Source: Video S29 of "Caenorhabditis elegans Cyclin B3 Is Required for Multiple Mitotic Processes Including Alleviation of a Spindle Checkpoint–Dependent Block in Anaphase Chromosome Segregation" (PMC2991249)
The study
The authors use RNAi feeding to deplete CYB-3, a B-type cyclin, alone or together with other proteins, and follow the early worm embryo by live imaging and immunostaining to ask what CYB-3 does in cell division.

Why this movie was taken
It is one of a set comparing the motor protein dynein under different RNAi treatments. This one-cell embryo comes from an OD203 hermaphrodite fed bacteria expressing dsRNA against both cyb-3 and mdf-1; MDF-1 is the worm Mad1, a spindle assembly checkpoint protein. Green is GFP::DHC-1, the GFP-tagged dynein heavy chain; red is mCherry::histone H2B, marking chromosomes. Both channels are overlaid in a single panel; the companion Video S28 covers GFP::DHC-1 dynamics under the same treatment. Spinning disk confocal, 60x lens, z-sections 1 µm apart; the methods give one time point every 30 s for live imaging. No clock or scale bar is visible in the frames supplied.

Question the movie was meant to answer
Where is dynein found over time, relative to the chromosomes, in an embryo depleted of both CYB-3 and MDF-1, and how do the chromosomes behave?

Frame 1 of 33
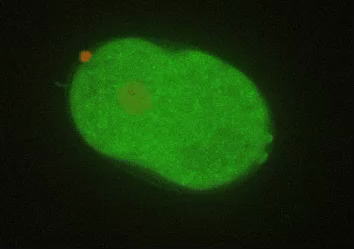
This is a one-cell *C. elegans* embryo before its first mitosis. Normally the maternal and paternal pronuclei meet, their centrosomes build a spindle, and sister kinetochores attach to opposite poles before anaphase. Dynein, a minus-end-directed microtubule motor, helps bring the pronuclei together, pulls on the spindle from the cortex, and acts at kinetochores, where in other work it strips off checkpoint proteins as attachments mature. Cyclin B3 partners with CDK1 to drive mitosis, and MDF-1 (Mad1) helps hold anaphase back while kinetochores are unattached. Depleting both tests where dynein goes, and whether the chromosomes can separate, when this cyclin and the checkpoint are missing together.

The embryo is now probably in early prophase, around the time of pronuclear migration. Its cortex pinches in on both sides near mid-length, consistent with the pseudocleavage furrow, a transient contraction that accompanies polarization. One pronucleus holds diffuse H2B with no resolved chromosomes, so its chromatin is still largely decondensed. It lies in the half bearing an H2B-positive polar body, so it could be the maternal one, but a second pronucleus is not yet visible and the label cannot tell the two apart. The axis is also unsettled: the polar body usually marks the anterior, yet in wild type it occasionally lies at the posterior (PMC4154684). GFP::DHC-1 fills the cytoplasm, with no clear enrichment at the nuclear envelope, centrosomes or chromatin yet.

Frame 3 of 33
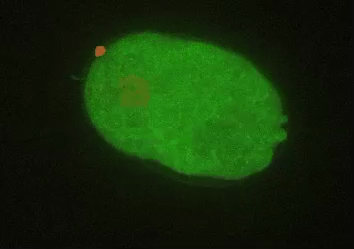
The pseudocleavage furrow is relaxing. Its indentation has nearly flattened on one side over about a minute and remains only as a shallow dip on the other, so the one-cell embryo is returning to a smoother oval. In wild-type embryos this furrow regresses without cutting the cell, as the actomyosin flows of polarization subside, so the change looks like normal progression despite the double depletion.

The pronucleus moves toward the polar-body end instead of toward the middle. With the embryo's shift removed, its centre goes from about 31% to 24% of the embryo's length from that end within a minute, mostly in the first 30 s. In wild type a maternal pronucleus moves this way only if the paternal centrosomes lie in that direction, so dynein may already be pulling it toward a partner near the polar body; cytoplasm redistributing as the cortex relaxes is the other explanation. Its H2B is still diffuse, without resolvable condensed chromosomes.

GFP::DHC-1 remains cytoplasmic, with no clear nuclear-envelope rim. A dimmer patch in the far half holds no detectable H2B, so nothing marks it as the missing pronucleus.

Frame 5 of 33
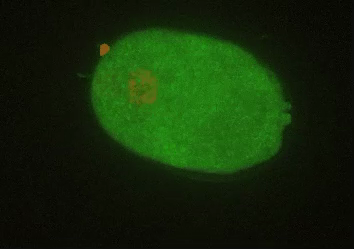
The embryo has finished relaxing its pseudocleavage furrow. The last shallow dip has flattened within about a minute, leaving a smooth mid-length contour, so the polarizing contractions have probably subided there without dividing the cell.

A second, out-of-focus nucleus is probably now showing. A faint H2B haze sits between the sharp pronucleus and the polar-body cortex, about 8% of the embryo's length from that end, and GFP::DHC-1 is slightly dimmer there, as in a nucleus. This is probably the other pronucleus, lying almost beside the first. In wild type the pronuclei meet near the posterior (PMC4154684). A meeting this close to the polar body would make that end the posterior, an uncommon arrangement that may have nothing to do with the RNAi. A polar body buried out of focus is a weaker alternative.

The sharp pronucleus stays about a quarter of the way along the embryo. Its H2B stands out more and looks patchier, which may be the start of prophase condensation, although no separate chromosomes are resolved.

GFP::DHC-1 stays cytoplasmic, with no convincing rim on the pronucleus or centrosomal focus. Its overall dimming is more likely bleaching or a focus change than loss of dynein. The dim patch in the far half still lacks H2B.

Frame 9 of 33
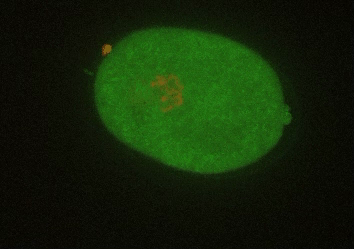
The two pronuclei set off together toward the middle of the embryo while their chromosomes condense, so this looks like centration of a joined pair. The sharp pronucleus barely moves at first, then takes larger steps, covering roughly a tenth of the embryo's length in about two minutes. The fainter H2B haze follows on its polar-body side, going from about 8% to 24% of the length. A nucleus that keeps pace with the first cannot be a fixed polar body, so it is most likely the second pronucleus. In wild type the pair forms near the posterior and dynein then draws it, with its centrosomes, to the centre. The same engine is likely here, starting from the polar-body end, which is therefore probably the posterior; neither microtubules nor centrosomes are visible, and cytoplasmic flow could contribute.

The sharp pronucleus's H2B has resolved from a patchy haze into curved strands and clumps with gaps between them, supporting the tentative condensation noted earlier. CYB-3 and MDF-1 depletion has therefore not blocked this step, but its timing cannot be judged from one embryo.

GFP::DHC-1 still shows no clear envelope rim or chromosomal enrichment; a small active pool could be hidden by the bright cytoplasm.

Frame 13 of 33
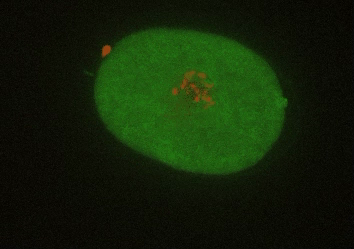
The pronuclear pair keeps centring and now turns, while its chromosomes condense further. The sharp pronucleus reaches about mid-length, covering roughly 15% of the embryo's length in two minutes in fairly even steps. The fainter H2B haze travels with it but swings from trailing behind to lying at its side, so the line joining the two nuclei goes from roughly along the long axis to nearly across it. In wild type this rotation accompanies centration and brings the centrosomes, held between the pronuclei, onto the long axis. A steady dynein pull on their microtubules would explain both movements, although no centrosomes are visible. Pronuclear meeting is thus well supported, with the second nucleus largely below or above the focal plane.

Long curved H2B strands give way to shorter, thicker segments and bright clumps, as expected when prophase chromosomes compact. They still move as a loosely spaced group, so the nuclear envelope probably still contains them. GFP::DHC-1 between them falls to about 85% of the surrounding cytoplasm, consistent with dynein being largely excluded from the nucleus and out-of-focus cytoplasm adding the rest.

GFP::DHC-1 otherwise remains cytoplasmic, with no convincing envelope rim or chromosomal signal.

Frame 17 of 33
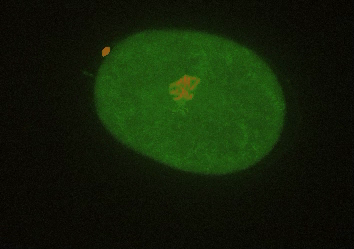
The embryo has passed from prophase into prometaphase, and dynein now gathers on the chromosomes. The dark nuclear space persists for about 30 s, then fills to cytoplasmic GFP::DHC-1 levels over the next 30–60 s, so the nuclear envelope has probably become permeable. The chromosomes meanwhile shorten into distinct rods and draw together, as expected when microtubules capture them.

GFP::DHC-1 rises slightly on the rods one frame before the end and then clearly, to about 1.3 times the nearby cytoplasm. The dynein-only record of this embryo (Video S28) shows the same rise, so the overlap does not come from the H2B overlay. *C. elegans* kinetochores run along the whole chromosome, so this fits kinetochore recruitment, perhaps with some spindle dynein. If depletion worked, this recruitment does not need CYB-3 or MDF-1.

A fainter dynein patch beside the rods also contains weak H2B and lies on the side where the second pronucleus had been. It is therefore probably the other parental chromosomes, out of focus and coated with dynein, now joining the first set. The sharp chromosomes drift back toward the polar-body end, and alignment is incomplete.

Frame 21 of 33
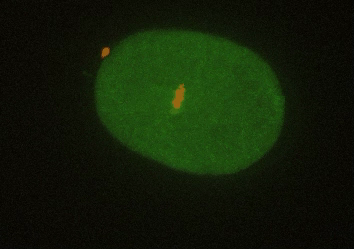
The chromosomes have congressed into a compact, metaphase-like plate. Loose rods pull inward at first, with a few arms still projecting after a minute. Those arms join the plate within the next 30 s, as expected when microtubules capture kinetochores from opposing poles. The plate settles a little nearer the polar-body end than the middle and turns nearly perpendicular to the long axis, implying a lengthwise spindle although no poles are visible. If depletion worked, congression does not require CYB-3 or MDF-1.

GFP::DHC-1 on the chromosomes reaches its highest level during this congression, about 1.4–1.5 times the adjacent cytoplasm, and stays near 1.4 once the plate has formed. In the dynein-only record (Video S28) it outlines the projecting arms and then the plate itself, as a kinetochore pool would. The overlay makes the plate look as if it loses dynein, but that is mostly compacting H2B hiding it. In the control embryo (Video S21) dynein instead forms a diffuse cloud around the plate, so the tight coat here may be unusual, though focus and expression differ between embryos.

The patch at the plate's end shrinks to a knob that still holds H2B, so it is probably out-of-focus chromosomes being drawn in. Sister chromatids have not visibly separated.

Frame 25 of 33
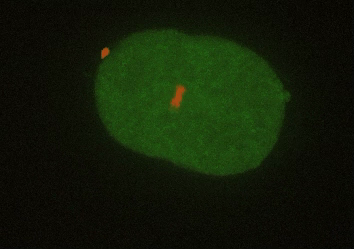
The embryo begins to furrow while its sister chromatids are still unseparated, as dynein leaves the chromosomes. Shallow indentations appear on opposite sides in the last 30 s, nearly in line with the chromosome plate, consistent with an early cytokinetic furrow. In the control embryo (Video S21) furrowing follows anaphase by more than a minute, when falling CDK1 activity lets the spindle direct actomyosin contraction. Here the plate stays single for about 90 s, tightening into a narrow bar, and only then broadens slightly. That could be the first sister movement, tilt, or loosening chromatin, but no gap separates two sets.

GFP::DHC-1 stays on the plate through this metaphase, sliding slowly from about 1.4 to 1.25 times the nearby cytoplasm and lining both faces of the plate in the dynein-only record (Video S28), where kinetochores lie. In the last 30 s it drops to about 1.1, much faster than cytoplasmic bleaching. In other work dynein strips checkpoint proteins from attached kinetochores, and that cargo should be reduced here without MDF-1; the sharp loss could instead mark kinetochores being remodelled as anaphase approaches.

The H2B-containing knob at the plate's end persists but shrinks. Small dynein-containing blebs reappear at the cortex opposite the polar body, where similar ones were present during prophase, perhaps from cortical contractility.

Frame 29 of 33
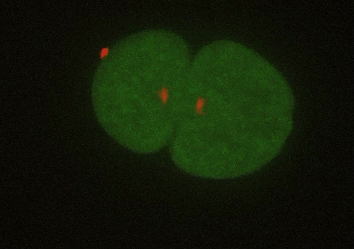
The embryo has entered anaphase and is dividing. Its plate splits into two parallel H2B masses within 30 s, probably because separase has cut cohesin. The sets separate fastest at first, then slow, reaching about a fifth of the embryo's length, with no H2B bridge visible. In the embryo given cyb-3 and control RNAi (Video S27), furrowing starts at a similar time after dynein loads, yet the plate stays single for at least six more minutes. Losing MDF-1 therefore probably lets this embryo segregate, as reported for the same double depletion (PMC3411242), although each movie is one embryo. Anaphase still comes about 5.5 min after the nuclei become permeable, against about 2 min in the control (Video S21), so release is late, again as reported.

The furrow deepens rapidly on both sides, then slows, with the centre still joined. Actomyosin contraction, probably positioned by the anaphase spindle, now cuts between the sets. The polar-body-end cell takes only about 41% of the area in view. The posterior daughter, P1, is normally the smaller one, so this supports the polar-body end being the posterior.

GFP::DHC-1 falls to cytoplasmic levels on the chromosomes within about a minute of splitting, without a resolved pole. The cortical bleb flattens away, suggesting it was transient.

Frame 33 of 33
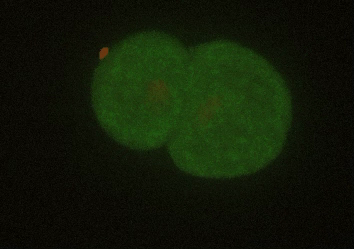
The embryo is exiting mitosis: both sets of chromosomes decondense as daughter nuclei probably re-form. The compact H2B masses swell and fade into diffuse patches over about two minutes. The polar body's H2B dims only at the start and then holds steady, so the continuing fade is mostly chromatin spreading, although focal drift could contribute. Falling CDK1 activity normally allows this. No bridge or lagging chromosome is visible.

The sets still drift apart, from about a fifth to just over a quarter of the embryo's length, at least as far as in the control and the mdf-1-depleted embryo (Videos S21 and S25) at matched times after splitting. The mass in the larger cell tilts, perhaps as the remaining spindle swings. That cell is probably AB, the normally larger anterior daughter, if the polar-body end is posterior. The clefts become shallower, consistent with daughters flattening together after cytokinesis, but no complete boundary is resolved, so furrow regression is not excluded.

GFP::DHC-1 stays cytoplasmic, with no clear nuclear exclusion or chromosomal enrichment. Across the movie, its chromosomal enrichment began in prometaphase, peaked as the plate formed, persisted through metaphase and was lost as the sisters separated. If depletion worked, neither CYB-3 nor MDF-1 is strictly required for this sequence.

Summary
In a one-cell *C. elegans* embryo, dynein normally helps move the pronuclei, acts at kinetochores and pulls on the spindle. Here, with CYB-3 and MDF-1 targeted, division proceeds. Times assume 30 s per frame. The pseudocleavage furrow relaxes by 2 min. A sharp pronucleus and a fainter, out-of-focus one, probably the two parental pronuclei, lie together near the polar-body end. They then move to the centre and turn, probably drawn by dynein, reaching mid-length by 6 min while the chromosomes condense. The nuclear space fills with GFP::DHC-1 by about 7.5 min, implying envelope permeabilization. By 8 min dynein gathers on the chromosomes as microtubules presumably capture them. A plate forms by about 9.5–10 min with dynein still on it. The cortex begins to furrow at about 12 min as dynein drops from the chromosomes, and the sisters have separated 30 s later, consistent with cohesin cleavage. By 16 min both sets have decondensed as daughter nuclei probably re-form. Completed cytokinesis is not proven.

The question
The movie, read with the dynein-only record of the same embryo (Video S28), largely answers the question. GFP::DHC-1 is cytoplasmic and excluded from the nucleus in prophase (through frame 14). It becomes enriched on the chromosomes in prometaphase (frames 16–17), peaks at about 1.4–1.5 times the nearby cytoplasm as the plate forms (frames 18–20), slides to 1.25 by frame 24, drops to 1.1 at frame 25 and is gone by frames 27–28. The chromosomes condense, congress, separate without a visible bridge and decondense. Dynein thus stays through metaphase and leaves around anaphase onset. With CYB-3 depleted and a control RNAi (Video S27), dynein stays on a plate that never separates, so losing MDF-1 probably permits both anaphase and dynein's departure; published work agrees that the block is abolished but anaphase stays late (PMC3411242). Each condition here is one embryo, depletion is not verified, and kinetochore and spindle dynein cannot be fully distinguished.

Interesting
1. Dynein forms a tight coat on the chromosomes here and in Video S27, whereas the control (Video S21) shows a weaker, diffuse spindle cloud (frames 18–24). CYB-3 loss may leave kinetochores overloaded with dynein or slow its release. Confidence is moderate, because expression and focus differ between embryos. Measuring kinetochore dynein, Spindly and ROD-1 in several embryos of each treatment, without and with MDF-1, would test this.

2. The pronuclei start at the polar-body end, and the cell formed there is the smaller one (about 40% of the area, frames 29–33). Both fit a posterior lying at the polar-body end, an uncommon variant in wild type (PMC4154684), more simply than a polarity defect. Confidence is moderate in one focal plane. PAR-2 and PAR-6 reporters with a sperm-derived marker would decide.

3. The furrow begins before sisters visibly separate (frame 25), whereas in the control it follows anaphase. Anaphase comes about 5.5 min after the nuclei become permeable, against about 2 min in the control, while furrowing starts about as long after dynein loading as in Video S27. Cytokinesis may keep its schedule while cohesin loss is late, even without the MDF-1 checkpoint. Confidence is moderate for the delay and low for the exact order. Faster imaging of myosin and a separase or cohesin reporter, in each single and double depletion, would test this.

